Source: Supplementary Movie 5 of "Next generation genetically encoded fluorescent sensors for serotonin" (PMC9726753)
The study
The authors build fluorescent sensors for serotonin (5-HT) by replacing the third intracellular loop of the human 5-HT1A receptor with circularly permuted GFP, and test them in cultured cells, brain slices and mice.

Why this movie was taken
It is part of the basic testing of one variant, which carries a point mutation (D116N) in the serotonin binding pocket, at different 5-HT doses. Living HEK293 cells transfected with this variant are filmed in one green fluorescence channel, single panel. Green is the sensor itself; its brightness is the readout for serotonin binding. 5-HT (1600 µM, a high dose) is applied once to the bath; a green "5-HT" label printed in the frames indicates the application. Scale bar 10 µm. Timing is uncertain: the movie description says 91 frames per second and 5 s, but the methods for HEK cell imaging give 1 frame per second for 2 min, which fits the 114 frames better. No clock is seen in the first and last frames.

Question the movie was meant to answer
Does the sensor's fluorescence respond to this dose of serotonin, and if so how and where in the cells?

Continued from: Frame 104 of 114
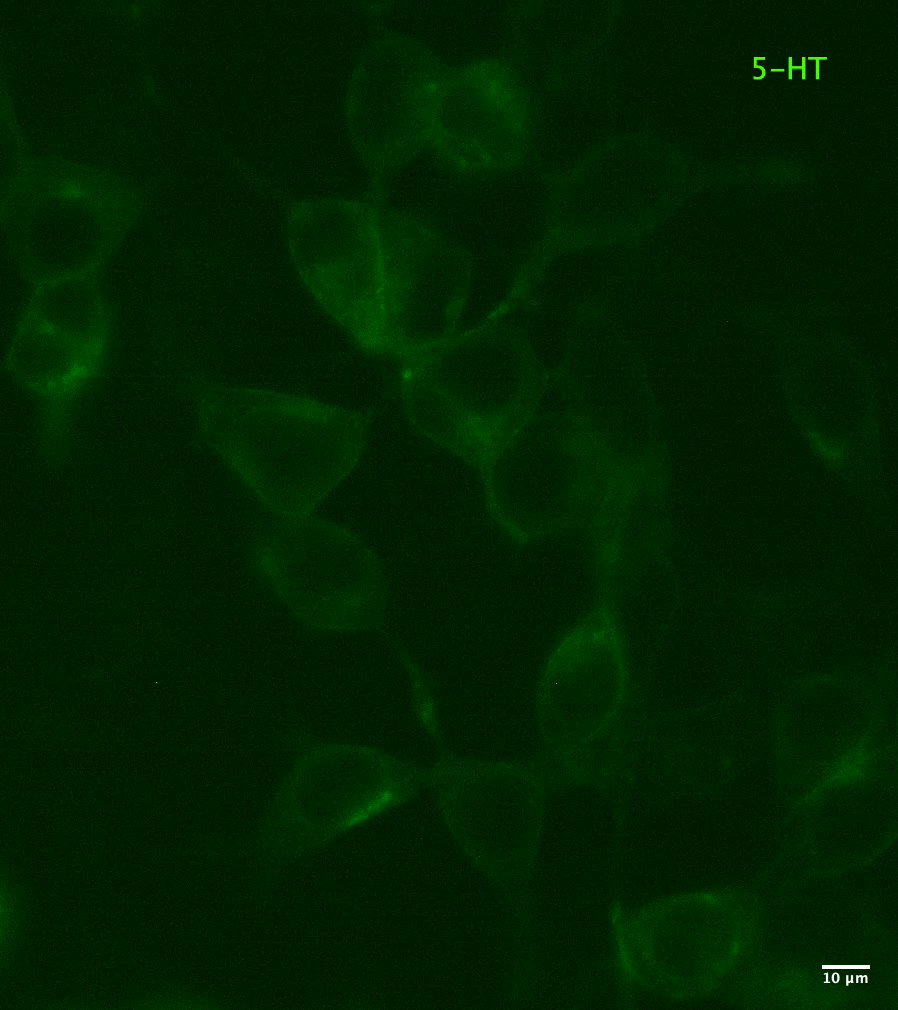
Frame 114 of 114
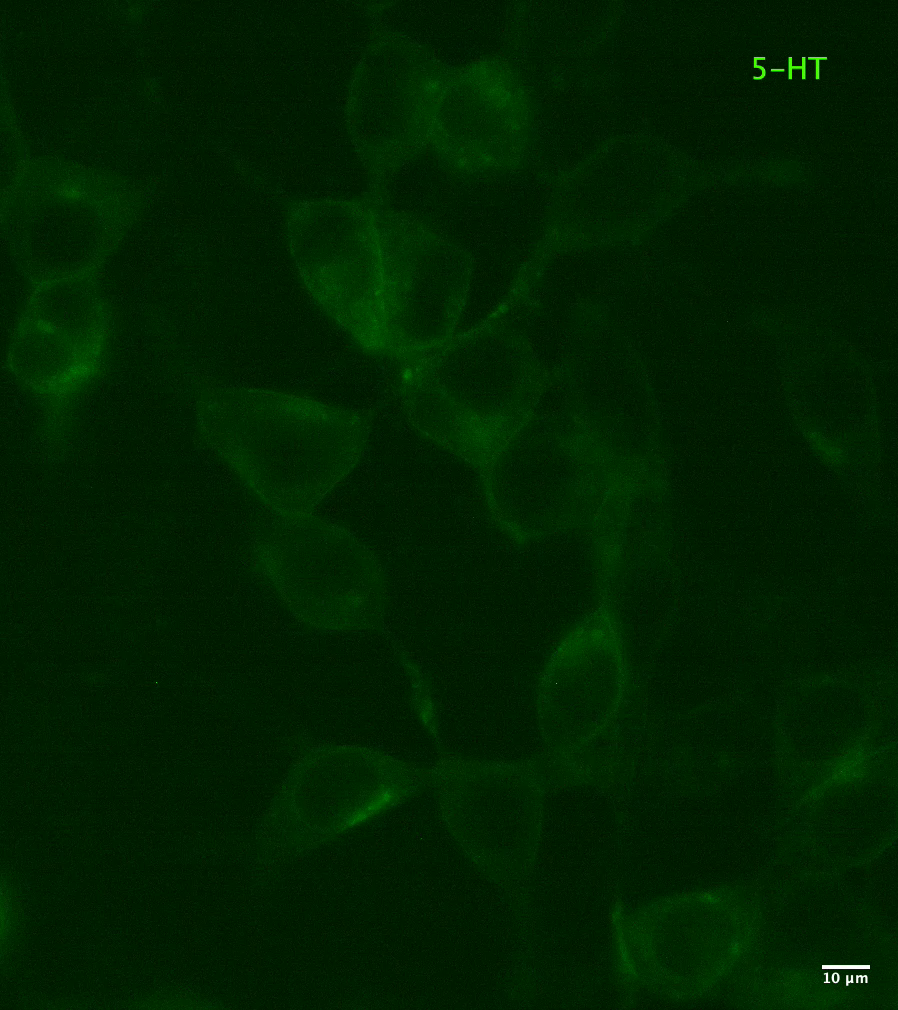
The D116N sensor stays dim to the end of the movie, with serotonin still labelled as present: free edges and cell contacts show neither recovery nor a second drop, and the central pair's contact varies only slightly. Perinuclear receptor, the junction spot and the beads along the thin process stay in place, as do the ring and spots in the rounded cell. The cells remain attached and keep their shapes.

Over the whole recording, the sensor responds to this dose by losing fluorescence, mainly at the plasma membrane and from the moment of the label, then holds that state. The weakened pocket therefore probably still binds serotonin when ligand is abundant, and the helix movement still reaches the circularly permuted GFP. In the authors' companion recordings of the same sensor, 1 µM gives no step at the label and 200 µM about halves the surface signal, so adding solution or bleaching alone does not explain the fall. A dip of about 17% before the label stays unexplained; it may be early serotonin or a bath effect. A vehicle control and washout would be needed to establish specificity and reversibility.

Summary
These HEK293 cells display a serotonin receptor at the plasma membrane with circularly permuted GFP in place of its third intracellular loop. Serotonin binding should shift the transmembrane helices and change the GFP's brightness. D116N removes the charge that normally anchors serotonin's amine, so binding probably needs a high dose. The sensor is steady until about frame 22 (21 s at the likelier 1 frame per second; 0.23 s at 91), then the surface loses about 17% and levels off from frame 33 to 39. The label appears at frame 40 (39 s; 0.43 s), and surface fluorescence falls at once across the field. The fall is half complete by frame 44 and about 90% complete by frame 50 (49 s; 0.54 s), probably as serotonin mixes through the bath and fills the weakened pockets. From frame 59 to 114 (58–113 s; 0.64–1.24 s), the sensor stays at about a third or less of its pre-label level, while perinuclear receptor remains visible. The cells stay attached, with no obvious damage.

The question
Yes, the sensor appears to respond, by dimming. The surface loses about two thirds of its pre-label signal, in free edges, cell contacts and thin processes, starting with the label. Frame 39 shows the level just before serotonin, 42 and 44 the fall, and 59, 89 and 114 the sustained dim state. Perinuclear patches lose only about a fifth to a quarter by frame 59, and none becomes brighter. The authors' companion movies of the same sensor support dose dependence: no step at 1 µM and a loss of about half at 200 µM. The earlier dip is uncertain: it is surface-selective and stops, so bleaching is unlikely, and early serotonin or a bath change is possible. Without a vehicle control or washout, specificity and reversibility remain open.

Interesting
First, perinuclear receptor keeps most of its signal while the surface dims, then sags by a further fifth or so after the surface has nearly settled. It could be ER or Golgi receptor that bath serotonin reaches slowly. Confidence is moderate for the first part and low for the second, because small drift or a cytosolic pH change could mimic it. Organelle markers, z-stacks and permeabilised cells given serotonin would test this.

Second, the central pair's contact keeps a faint line after most free edges fade. Its line loses about the same fraction as cell outlines overall, roughly 80% of its height above the surroundings, so two apposed membranes doubling the residual signal is enough to explain it. Nothing here suggests that serotonin reaches the cleft less well. A membrane dye to correct for thickness would confirm this.

Third, puncta do not build up across the field during sustained exposure, but one rounded cell shows a ring near its base from about frame 71 and brighter spots beside it from about frame 89. These may be local vesicles or folds drifting into focus. The loop replacement may limit arrestin coupling, but the recording may be too short to show uptake. Confidence is low. Surface-tag antibody labelling and an arrestin recruitment assay over 30 minutes, against wild-type receptor, would test it.

